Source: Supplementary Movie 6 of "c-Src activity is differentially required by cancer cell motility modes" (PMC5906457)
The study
The authors use human A375 melanoma cells (BRAF V600E mutant) and change Src activity with inhibitors or mutant forms of Src. They film the cells on fibronectin-coated glass, on uncoated glass, in collagen gels and confined under a slab of PDMS, to test what Src does in different modes of migration.

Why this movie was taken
It shows one cell on uncoated glass, a non-adherent condition, expressing Src Y529F, an open, constitutively active mutant. A companion movie shows normal Src. Spinning disk confocal; the matching figure uses the central Z-section. Two greyscale panels show the same cell: left, EGFP-c-Src Y529F (where the active Src is); right, FusionRed-paxillin (a focal adhesion marker). The supplementary legend names the second marker as F-tractin, but the label in the frames and the main text say paxillin. The printed clock runs from 0 to 600 s over 121 frames, so about 5 s per frame. No scale is given.

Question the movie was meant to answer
When Src is constantly active in a non-adherent cell, what does the cell edge do over time, and where are Src and paxillin found?

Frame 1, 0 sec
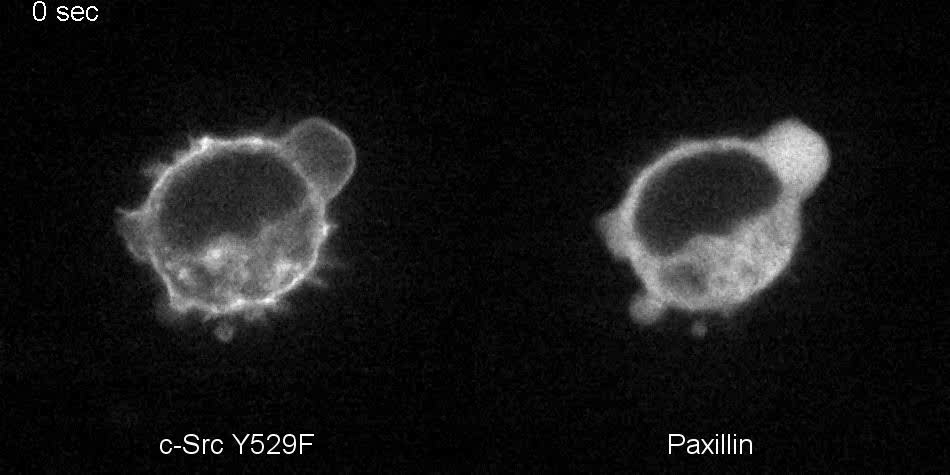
This melanoma cell has little to grip on uncoated glass, so it stays round, and its edge is shaped mainly by cortical tension and internal pressure. In blebbing cells generally, myosin squeezes the actin cortex, cytosol pushes out membrane where the cortex tears or detaches, and a new cortex then assembles and pulls the bleb back. Src is anchored to membranes by its lipidated N-terminus and is normally held shut when its phosphorylated tail tyrosine binds its own SH2 domain. Y529F removes that clamp, so the movie asks whether constant Src activity changes this edge cycle, and whether paxillin, an adhesion scaffold and Src substrate, gathers anywhere.

The cell is already blebbing: a large round bleb stands beside the nucleus, with smaller ones on the opposite flank and underside. Active Src outlines the plasma membrane, fine spikes and bright patches, and marks puncta beside the nucleus, probably endosomes or Golgi. Its rim is fainter around the large bleb, perhaps because that membrane is smooth and freshly unfolded. Paxillin is diffuse, excluded from the nucleus and forms no plaques in this plane; it fills the large bleb brightly, as expected for soluble protein in organelle-poor cytosol. Whether that bleb is growing or retracting cannot be told yet.

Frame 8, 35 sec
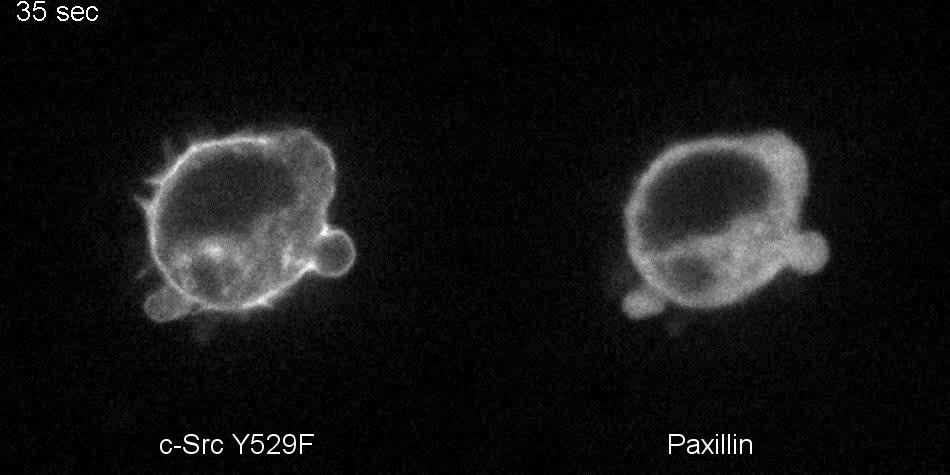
The cell is running several bleb cycles at once, out of step: the large bleb beside the nucleus is retracting, settling over 35 s into a broad shoulder, while a new one inflates from the spiky flank below it. The newcomer is only a faint bud at 10 s, full-sized by 20 s, then shrinks slowly. On the opposite side, a lower-flank bleb fills by half again within 5 s and stays out, while the one above it subsides, leaving spikes. Such fast inflation and slow withdrawal fits pressure-driven cytosol flow followed by myosin pulling on a rebuilt cortex, though neither is labelled. Release of pressure through the new blebs may help the old ones subside.

Active Src outlines the new bleb sharply at about two-thirds of the body's rim level at 20 s and three-quarters at 35 s. That is no brighter than the older bleb, whose rim also rises as it shrinks, so dilution of Src in newly unfolded membrane remains possible. Paxillin enters the new bleb as diffuse protein without plaques, and the retracting bleb loses its extra brightness, probably as its cytosol remixes with the cell body.

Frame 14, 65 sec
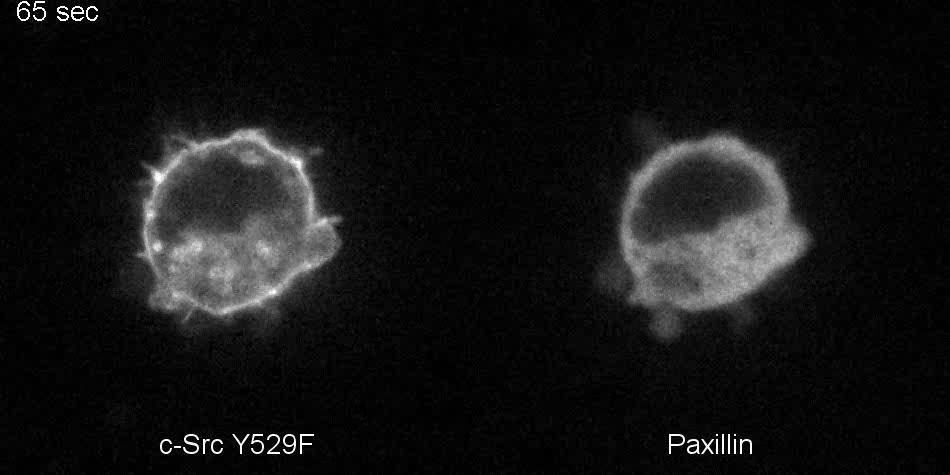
The cell is in a retraction phase in this plane: all three visible blebs are being drawn back. The old shoulder is gone by about 55 s, leaving the cell nearly round. The bleb that inflated by 20 s gives up only about 15% of its area by 40 s, then shrinks faster, to a blunt point by 65 s, and the lower bleb on the opposite flank crumples to a nub. This slow-then-fast withdrawal fits a delay while cortex is rebuilt before myosin can pull, though neither is labelled. Blebbing has not stopped, because faint paxillin-filled lobes appear out of focus, including a new one beneath the cell at 65 s.

Where the shoulder withdrew, the faint Src rim becomes bright and spiky. Surplus membrane may crumple there, packing more Src into each stretch of edge, or Src may return with new cortex. Crumpling alone is a weak explanation for the spikes, because the companion cell with normal Src retracts blebs and keeps a smooth edge; thin, actin-supported protrusions promoted by active Src are a good alternative. Paxillin shows no matching enrichment and remains cytosolic, so these Src-rich spots do not look like adhesions.

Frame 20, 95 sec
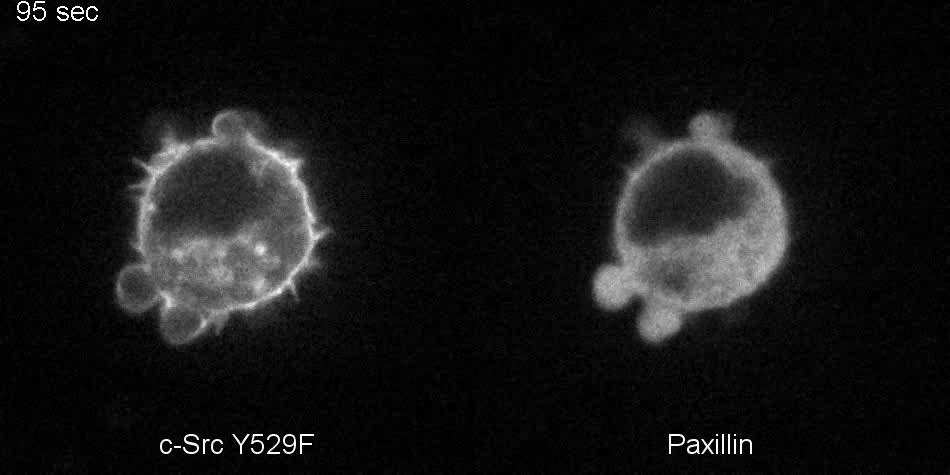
The cell moves the site of blebbing: the flank bleb from 20 s is fully reabsorbed by about 85 s, while three smaller, narrow-necked blebs occupy other parts of the edge. The one beneath the cell, out of focus at 65 s, sharpens by 70 s; another rises over the nucleus by 75 s; a third appears on the flank opposite the lost bleb by 90 s and is larger at 95 s. A narrow neck suggests that the membrane bulges through a small gap in otherwise intact cortex. Pressure restored by retraction may help drive the new blebs, but the overlap in timing does not prove it.

Active Src rims these blebs at only about half the level of the spiky cell body, as expected if newly unfolded membrane dilutes it. Src-rich spikes again mark the retracted flank, and others lengthen on the nuclear flank. Paxillin fills the blebs, brightest in the lower two, but still forms no plaques.

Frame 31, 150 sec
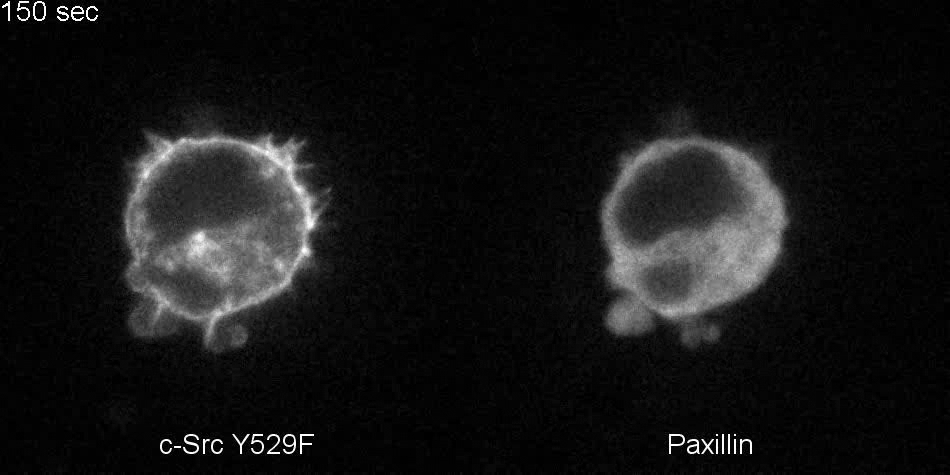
The cell completes another out-of-phase round of retraction. The bleb over the nucleus flattens by about 130 s, the lower one widens into a cone and is absorbed by about 140 s, and the flank bleb shrinks to a nub by 150 s. Each lasted roughly a minute, fitting cycles of cortex rebuilding and contraction. Replacements arise nearby: a faint lobe beneath the cell by 105 s, which becomes two-lobed and then shrinks, and another below the flank bleb by 140 s, larger at 150 s.

Active Src marks a thin, straight line from the cell to the two-lobed bleb, where paxillin is barely detectable. It could be a membrane-rich neck, or a spike lying against the bleb, since small spikes stood there at 95 s.

Src-rich spikes fan out beside the bleb over the nucleus by 115 s, before it has flattened, and keep brightening on the neighbouring flank, where the first shoulder was absorbed at 55 s. Growth on that timing looks more like active, probably actin-supported, protrusion than membrane crumpled by one retraction.

Paxillin remains cytosolic, without plaques. A second region excluding it sharpens below the nucleus, perhaps a nuclear lobe or vacuole, with Src puncta clustering between the two.

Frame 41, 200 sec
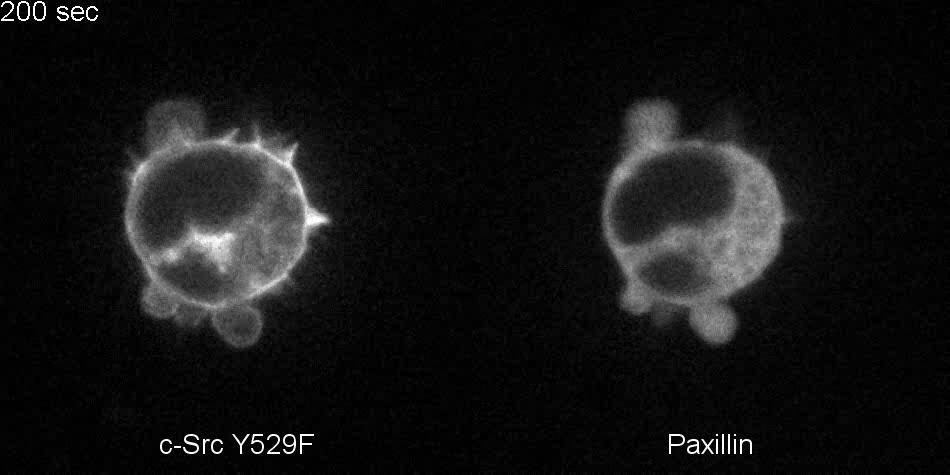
The cell enters another inflation phase as its older lower blebs withdraw. The two-lobed bleb collapses to a short Src-marked stub by 165 s, and the flank bleb stays large until about 175 s, then shrinks. A new bleb over the nucleus is faint at 185 s and large by 190 s; another, beneath the cell, grows from a bud at 190 s to a sphere by 200 s. Growth over 5 to 10 s against slower withdrawal again fits pressure-driven filling followed by contraction.

Active Src rims the flank bleb more distinctly at 165–175 s, before it shrinks much, so crumpling alone may not explain rim brightening; Src may return with new cortex, or the rim may simply have come into focus. On the opposite flank, separate Src spikes give way to one thick cone, probably by bundling or folding together. Paxillin is only faint there, and it fills the new blebs without forming plaques. Src puncta gather more tightly between the two paxillin-poor regions, consistent with an endosomal or Golgi pool.

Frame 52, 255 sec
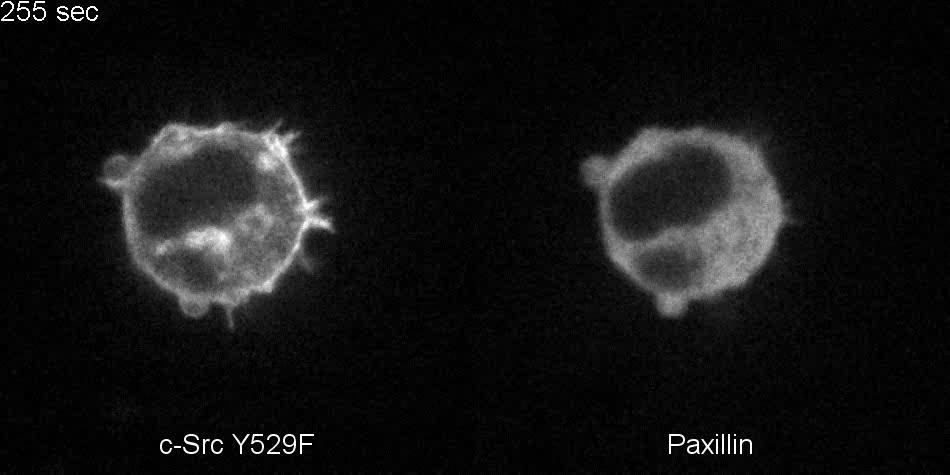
The cell shifts back toward retraction, reabsorbing both large blebs with little synchrony. The one beneath the cell shrinks from about 230 s and is gone by 255 s, with a Src-rich spike left beside its site. The one over the nucleus narrows to a cone by 245 s and a low, rough bump by 255 s. Small replacements form: one on the nuclear flank by 230 s, where a Src spike stood, and another underneath at 255 s. The nuclear-flank spike stays visible beside its bleb until about 240 s, so it is not simply unfolded to supply membrane; a weak cortex at its base could explain the shared site.

Active Src on the rim of the bleb over the nucleus rises from about 0.4 of the body level at 200 s to 0.5 at 220 s and 0.65 at 230 s, starting while the bleb is still large. Paxillin inside it barely changes, so focus alone does not easily explain the rise, which fits Src returning as the bleb ages. Src patches then lie just inside the collapsed bleb, perhaps infolded or internalised membrane. The thick cone splays into several prongs, so its fusion was reversible.

Paxillin stays cytosolic, without plaques.

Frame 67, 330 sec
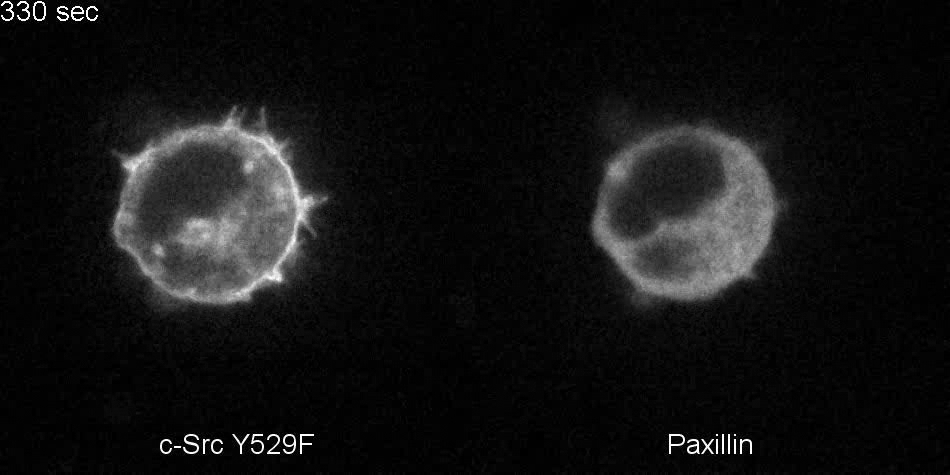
The cell runs one large bleb through a full cycle and ends nearly round. The bud underneath fills within 10 s to a paxillin-bright sphere, largest at 265 s, has already lost about a quarter of its area by 280 s, broadens into a cone by 305 s and is absorbed by 320 s. This again fits fast pressure-driven filling, then contraction of a rebuilt cortex. As its neck widens, its paxillin evens out with the cell body, as expected if cytosol is mixing back. The small nuclear-flank bleb collapses to a spiky corner; a neighbour appears below it by 280 s and flattens by 330 s. Faint out-of-focus lobes suggest blebbing continues elsewhere.

Active Src outlines the large bleb clearly but at only two-thirds of the body's rim level through 280 s, rising to about three-quarters by 295 s as it shrinks. Bright Src puncta gather inside the base of the nuclear-flank bleb at 290–305 s, perhaps endosomes or infolded membrane. Src spikes persist on the opposite, bleb-free flank, so they are not merely short-lived remnants of collapse.

Paxillin still forms no plaques. Its lower excluded region blurs by 330 s, probably moving out of plane.

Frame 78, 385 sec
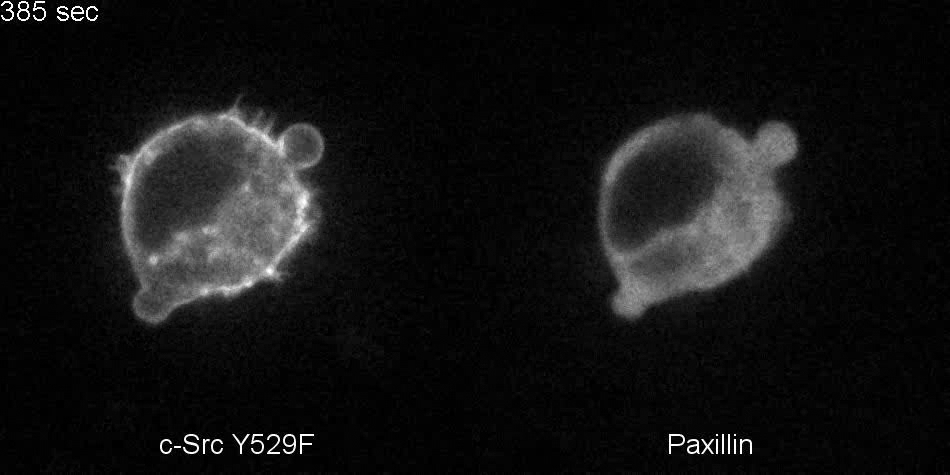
The cell leaves its nearly round state and runs two blebs through inflation and withdrawal, then starts a third. A small bud below the nuclear flank at 340 s becomes a large lobe by 350 s, holds to about 365 s, then shortens on a widening base, consistent with a rebuilt cortex pulling. The other bleb emerges by 340 s among the long-lived Src spikes of the opposite flank and shrinks to a rough, Src-rich patch by 385 s. A narrow-necked sphere appears above it between 375 and 385 s, also beside spikes. Spikes survive around the bleb necks, so the blebs do not visibly use them up as membrane reserves.

Active Src rims the lower lobe faintly at 350 s and more clearly by 360–365 s, before much shrinkage. Paxillin inside the lobe brightens over the same seconds, so the lobe moving into focus probably accounts for part of this, and it is weak evidence that Src builds up before withdrawal.

Paxillin fills the blebs without plaques. Its lower excluded region remains faintly visible, so it has not left the plane as I suggested. Src puncta still line the nuclear border there.

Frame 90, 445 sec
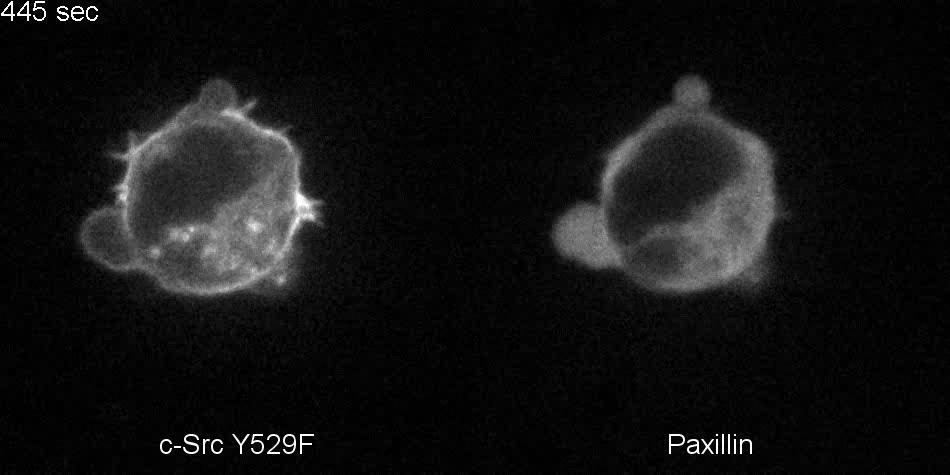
The cell again trades old blebs for new ones. The lower nuclear-flank bleb sinks to a corner by 405 s and is smoothed away by about 425 s. The narrow-necked sphere on the opposite flank swells slightly to 395 s, then shortens on a widening base and is absorbed by 445 s. A lobe lower on that same flank appears out of focus at 405 s and has mostly withdrawn by 445 s, leaving small Src-marked projections. Two others then inflate: a small bud on the nuclear flank at 435 s is a large, paxillin-bright sphere 10 s later, and a smaller bleb rises over the nucleus.

The flank bud grew from fairly smooth membrane below the spikes, so visible spikes are not required at a bleb site; a local cortical weakness could suffice. Active Src rims both newcomers at less than half the body level, but the older sphere's rim climbed from two-thirds to nearly four-fifths between 395 and 415 s while its paxillin stayed steady, fitting Src build-up as blebs age.

Src puncta become more conspicuous in the cytoplasm, perhaps endosomes accumulating or moving into plane. Paxillin still forms no plaques.

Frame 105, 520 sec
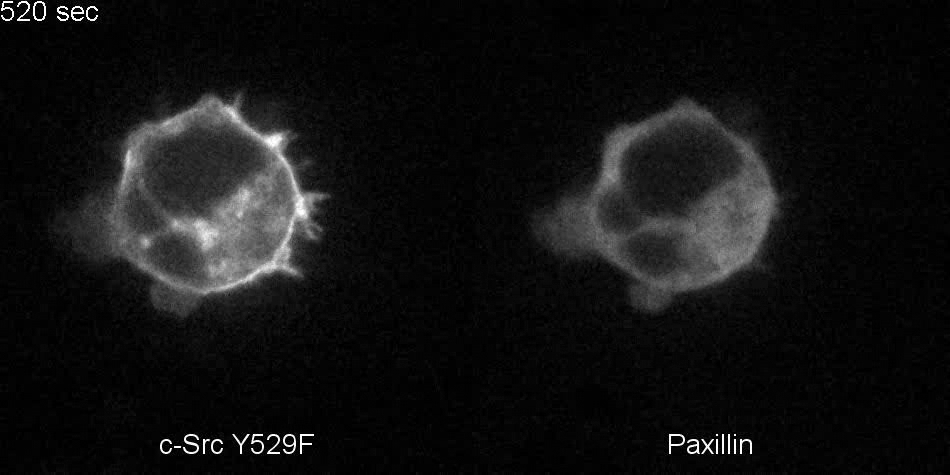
The cell completes another out-of-phase retraction round as blebbing moves largely out of this plane. The flank bleb broadens at its base by 460 s, shortens to a shoulder by 495 s and is absorbed by 510 s. The bleb over the nucleus is full-sized by 450 s, loses less than a tenth of its area by 470 s, then sinks through a cone to a low corner, again fitting contraction of a rebuilt cortex. Blurred replacements appear beneath the cell by 470 s and on the flank by about 495 s.

Active Src outlines the nuclear bleb more clearly by 460 s than at 445 s, but its paxillin brightens in step, so filling or focus could explain this. Between these two blebs, Src brightens into a patch on the nuclear flank at 465–480 s beside a small paxillin lobe, perhaps folded membrane. Src spikes multiply along the opposite flank, including where the blurred lower lobe withdrew at about 445 s.

Paxillin forms no plaques, but a third region excluding it appears beside the nucleus, bordered by a thin Src line, probably another nuclear lobe or vacuole. Scattered Src puncta give way to fewer patches between these regions, so the lasting endosome accumulation I suggested at 445 s is not supported.

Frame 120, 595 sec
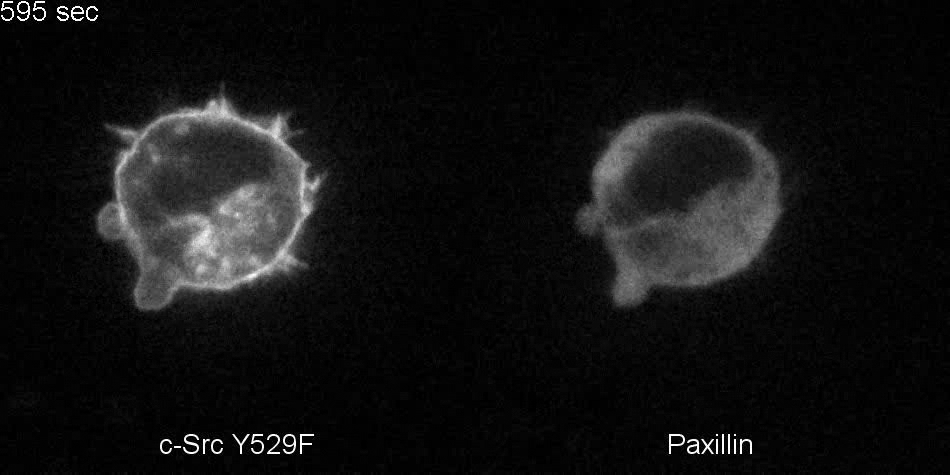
The cell is still blebbing as the recording ends, with one bleb apparently budding from another. As the blurred flank lobe withdraws, a small sphere forms at its tip by 545 s; the lobe then shrinks away, leaving the sphere drawn against the cell edge by 570 s and smaller by 595 s. Contraction of the parent lobe probably squeezed cytosol through a weak spot at its tip. Below it, a bud at 560 s becomes a large lobe by 570 s, then broadens at its base by 595 s.

Active Src rims both blebs at about half the body's level at 570 s and slightly more by 595 s as they shrink. New Src spikes appear over the nucleus, where no bleb is retracting, while those on the opposite flank thin out, so the cell keeps remaking these thin protrusions. The central Src patch peaks around 545 s, then spreads into a mesh, consistent with mobile endomembranes.

Paxillin's third excluded region seems to merge with the nuclear one by 560 s, favouring a nuclear lobe over a vacuole. Throughout, paxillin stays cytosolic without plaques. The same pair of markers shows many plaques in a spread Y529F cell on fibronectin, so the reporter can reveal adhesions, and active Src without a gripping surface does not suffice to build them in this plane.

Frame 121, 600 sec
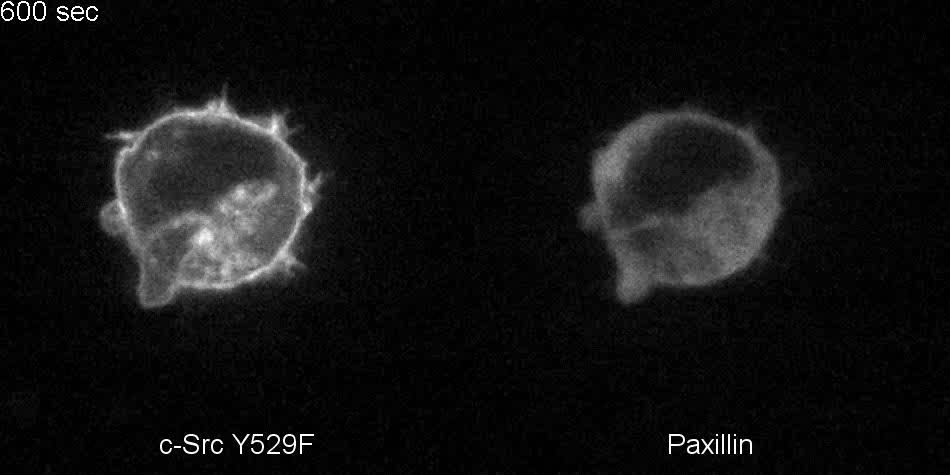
The cell ends the recording still withdrawing both blebs. Over these 5 s the lower bleb loses its pinched neck and becomes a straighter-sided, slightly shorter cone, while the small sphere left by its parent lobe settles a little closer to the edge. Widening at the base is how earlier blebs here began to be absorbed, and it fits contraction of a rebuilt cortex, which neither marker shows directly.

Active Src still outlines both blebs, but more weakly than the cell body, whose spikes barely change. Inside, the Src mesh resolves into a compact bright patch beside the lower paxillin-poor region, probably mobile endosomes or Golgi, though a small focus shift could do the same. A thin Src-lined strip of cytoplasm still separates that region from the nucleus, so the merging I described at 595 s does not establish that all the excluded regions are nuclear lobes.

Paxillin remains diffuse and fills both blebs without plaques.

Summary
This rounded melanoma cell blebs continuously for 600 s without spreading, while its membrane also bears thin, Src-rich spikes. In blebbing cells generally, myosin-driven pressure pushes membrane out where cortex is weak, then rebuilt cortex pulls it back over 1–2 min (PMC4632591). The timing here fits: about twenty blebs in this plane usually fill within 5–15 s, hold or shrink slowly, then shorten on a widening base, most lasting about a minute. Neither actin nor myosin is labelled, so the mechanism is inferred.

The cycles run out of step. The large bleb at 0 s is absorbed by about 55 s; three narrow-necked blebs replace it elsewhere by 95 s. The cell is nearly round at 255 and 330 s, inflates new blebs by 445 s, apparently buds a secondary bleb from a lobe around 545 s, and is withdrawing two blebs at 600 s.

Active Src stays on the plasma membrane, spikes and mobile internal puncta. Paxillin stays in the cytosol, flowing into blebs and remixing as they retract.

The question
The edge does two things at once: blebs inflate and retract, and thin spikes grow, shift, fuse and splay, some sites staying spiky for minutes. Active Src outlines the body and blebs, is strongest on spikes, and marks internal membranes. Paxillin is diffuse and fills blebs without plaques or rim enrichment; this fits the paxillin label better than F-tractin, which marks cortical and filamentous actin in a confined cell of this study. The frames at 0, 95, 255, 445 and 600 s show this.

The companion cell with normal Src, also on uncoated glass, blebs too, so blebbing does not need the mutant. Its blebs are broader, many stay out for over 100 s, its edge is mostly smooth, and much of its Src sits in a bright pool beside the nucleus. Its paxillin is equally diffuse. Spikes and Src spread along the edge are therefore the likely effects of constant activity. This fits work in adherent cells, where Y529F promotes protrusions (PMC6231447). It is one cell of each kind, and the glass contact, where adhesions would form, may be out of plane.

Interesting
First, young bleb rims carry about 0.4–0.7 of the body's Src signal, as at 95 and 445 s, and rise as blebs age and shrink. Src may return with new cortex, or unfolded membrane may initially dilute it. Confident of the rise during retraction; less sure it starts earlier, since paxillin sometimes brightens in step, as at 350–365 s, suggesting focus. Film Src with a membrane dye and an actin or ezrin marker in fast 3D.

Second, Src-rich spikes persist on the flank opposite the nucleus-side blebs and at places on the nuclear flank. They could be actin-supported protrusions or surplus membrane. The first seems likelier: some grow long after the nearest bleb is absorbed, and the normal-Src cell retracts blebs without leaving them. Confident they persist; unsure what supports them. Label actin, and inhibit Arp2/3 or formins.

Third, Src puncta gather between the paxillin-poor regions (255 s), scatter (445 s) and regroup (600 s). They could be recycling endosomes, which hold perinuclear Src in other cells (PMC5524651), or Golgi, shifted as the cell deforms. Moderately sure, since focus could contribute. Co-image Rab11 and Golgi markers with a DNA dye, which would also identify the paxillin-poor regions.

